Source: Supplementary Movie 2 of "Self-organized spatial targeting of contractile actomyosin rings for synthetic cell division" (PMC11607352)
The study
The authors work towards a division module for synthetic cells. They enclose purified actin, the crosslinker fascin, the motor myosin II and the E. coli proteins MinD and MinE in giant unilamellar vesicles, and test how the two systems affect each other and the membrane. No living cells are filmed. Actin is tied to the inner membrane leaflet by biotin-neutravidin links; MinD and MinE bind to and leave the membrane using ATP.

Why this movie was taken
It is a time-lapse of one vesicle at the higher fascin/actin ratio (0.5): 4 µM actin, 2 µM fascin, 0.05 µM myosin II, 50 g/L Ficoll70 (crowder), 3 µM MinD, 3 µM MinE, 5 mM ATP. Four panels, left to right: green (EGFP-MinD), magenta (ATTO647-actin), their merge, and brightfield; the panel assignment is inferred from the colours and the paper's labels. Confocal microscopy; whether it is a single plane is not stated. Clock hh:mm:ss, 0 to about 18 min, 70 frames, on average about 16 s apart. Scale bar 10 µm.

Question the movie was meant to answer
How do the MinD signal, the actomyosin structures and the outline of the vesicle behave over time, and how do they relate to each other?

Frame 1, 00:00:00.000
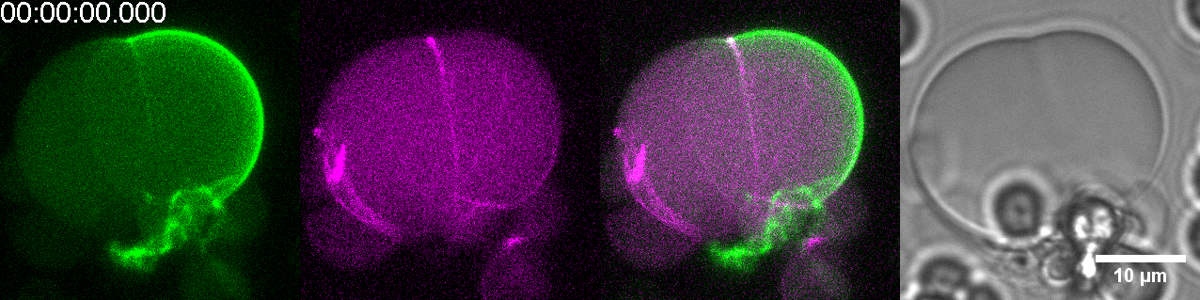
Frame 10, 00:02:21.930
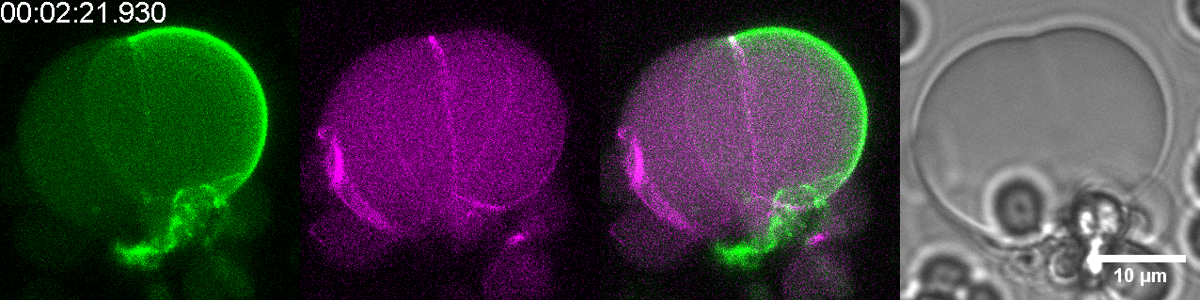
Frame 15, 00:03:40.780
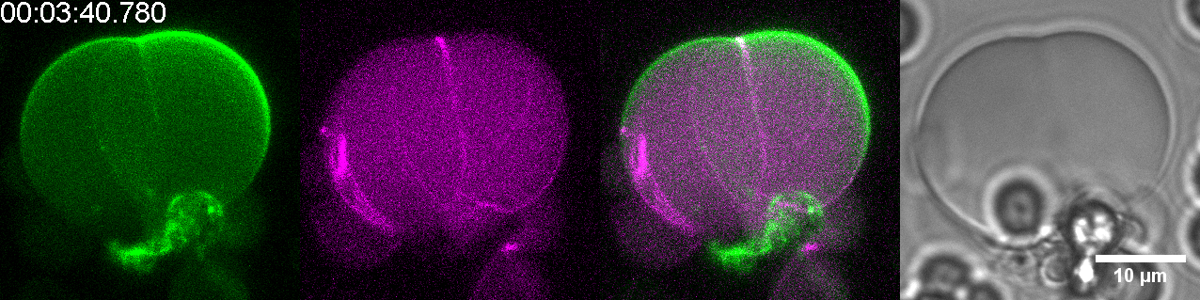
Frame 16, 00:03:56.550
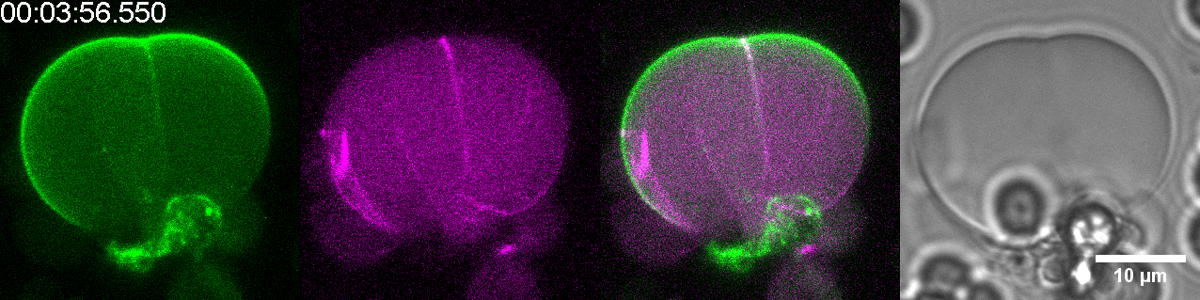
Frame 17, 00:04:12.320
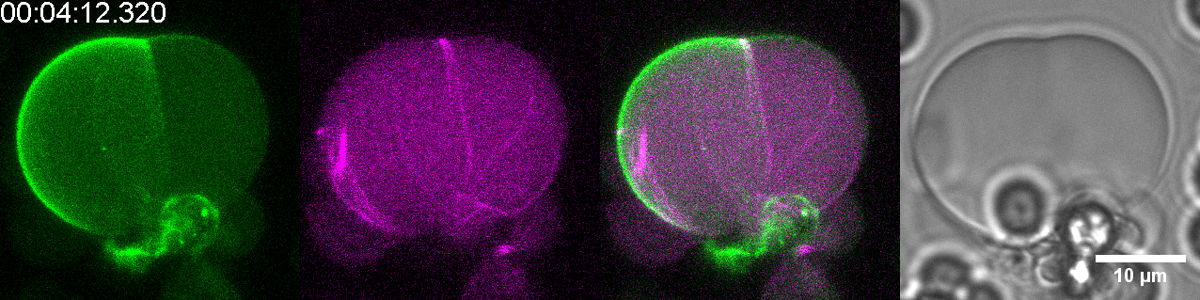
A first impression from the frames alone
The MinD cap has two kinds of edge: sharp where it meets actin, gradual where it does not. Seen: in the long polarised phases on either lobe, MinD stops abruptly at the actin-marked notch and the haze steps down along the bundle. The step follows the bundle when its anchor moves by micrometres. In the first switch, the stalled release and the long final phase, the end away from actin fades gradually toward the base. Known: a free Min reaction-diffusion front should have a width set by diffusion and detachment. Inference: the sharp edge is pinned or made steeper by the bundle or the furrow beneath it, while the graded edge is a free front. Two edges of one domain in one vesicle give an internal comparison that mere coincidence with actin does not.

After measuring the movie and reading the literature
MinD patches stop sharply at actin bundles
In one artificial vesicle, a patch of the bacterial protein MinD stops within about a micrometre at an actin bundle while its other end fades over several micrometres, but whether the bundle causes the sharp edge is untested.

What cannot be tested comes first. Showing that actin makes the edge needs bundle cutting, a membrane dye, or vesicles with MinDE but no actin; no opened movie offers these. The cause is therefore inferred.

What is seen is clear. An anchored actin ring crosses this vesicle. Where both ends of the MinD cap could be fitted, the end away from the notch was more than three times wider in 39 of 39 frames, from two phases of one vesicle: 0.98 against 5.2 µm with the cap on the left, 0.55 against 8.7 µm in the long right phase. The edge follows the actin spot (r=0.99), and a second haze boundary early on also lies on actin (14/14 bands), as expected for the front and back arcs of a tilted ring.

Several measurements go the other way. The early notch edge is 3 µm wide; the movies are standard-deviation projections, so tilt may be the reason. The graded end carries diffuse actin late in the movie (r=-0.82), so it is not a clean free front. Only 30-64% of the steepest MinD-edge pixels lie near a detected bundle. And the bundle moves: about 1.6 µm away from the left cap as it arrives and 3.7 µm away from the later right cap, as expected if MinD sweeps actin. It also drifted back towards the left cap with the edge still on it, which sweeping alone does not explain.

In 4 of 4 other movies analysed, steep MinD edges lie on actin at least twice as often as in rotated controls. Movie 7 is confounded by lipid phases, leaving Movies 1, 3 and 5. In near-spherical Movie 1 a patch fills a bundle-outlined area, so a furrow is not required. The two-end contrast was not measured outside Movie 2.

The paper already holds the idea. It describes bundle-delimited areas and speculates about lateral diffusion barriers for Min fluxes, plots MinD stepping at actin (Fig. 3b), shows filling of delimited regions (Supp. Fig. 5a), and shows this vesicle's sharp notch end (Fig. 2a). A Min model in PMC6117030 treats membrane edges that constrain diffusion and finds asymmetric Min profiles, which is both a precedent and a rival. What remains new is a width measurement in one vesicle.

I favour a fence, at about 60%, working together with sweeping. The observation stands; the interpretation is partly supported and largely stated by the authors.

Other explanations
1. Actin follows MinD (diffusiophoresis), about 20% as main cause. For: relative to the vesicle midline the bundle moved about 1.6 µm away from the arriving left cap in frames 14-19 (-1.08 to +0.51 µm) and about 3.7 µm away from the right cap in frames 27-39 (-1.11 to -4.78 µm). Against: during the left cap, frames 19-26, it moved back about 1.5 µm towards that cap, yet the edge stayed on it; it hardly moved in frames 1-14 beside the right cap. The midline shifts when shape changes, so these are approximate.
2. Furrow curvature, about 5% alone. Inseparable from actin at this notch; Movie 1 shows actin-bounded edges on near-spherical membrane.
3. Built-in asymmetry of a Min wave, about 7%. Modelled Min profiles are asymmetric, decrease sharper than increase (PMC6117030), so one domain can have unlike ends without a fence. Against: the sharp end is at the bundle whichever lobe is filled, and persists in a stalled cap.
4. Projection, about 5% as full explanation. Movies are standard-deviation z-projections; tilt may explain the broad early notch. Against: the single equatorial plane in Fig. 2a also ends abruptly at the notch and fades below.
5. Internal septum, under 3%: two separate haze boundaries speak against it; no membrane dye.
6. Far end shaped by diffuse actin or the clump: likely a contributor (r=-0.82); weakens the 'free front' half of the claim.

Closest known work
PMC11607352 (source, opened): nearest. Same system and vesicle; states the barrier as a speculation for blebbing vesicles and plots MinD steps at actin. Left as new: only the measured two-end contrast in one single-ring vesicle.
PMC6117030, Effects of geometry and topography on Min-protein dynamics (opened, passages only): theory; the edge of a membrane patch constrains diffusion of bound MinE and bends waves, and Min profiles are asymmetric. Same: an edge that blocks diffusion shapes the pattern. Differs: edge of the membrane itself, no actin, no vesicle.
PMC6158289, MinDE as a generic spatial cue (abstract only): Min transports membrane cargo; supports rival 1.
PMC9569390, division ring in minimal cells (abstract only): Min with an FtsZ ring in vesicles; edge sharpness not in the abstract.
PMC8050101, contractile actomyosin rings in vesicles (abstract only): no Min.
The source's reference 53 could not be identified.

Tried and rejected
'The bundle is nearly unmoved when MinD switches lobe' was withdrawn: measured, it moved about 1.6 µm away from the arriving cap. 'The notch is always sharp' fails in frames 1-14. 'The far end is actin-free' fails in the late phase. Far-end fits in frames 1-14 and 30-34 reach 93-101 µm and are not counted. Movie 7 was dropped as clean support because actin and lipid boundaries coincide. Movie 1 frame 32 edge fit (0.09 µm) is below optical resolution and not used. Two faulty rim outlines and a crashed ridge test were redone. Saturation was not corrected. Widths near the resolution limit cannot give a diffusion constant.

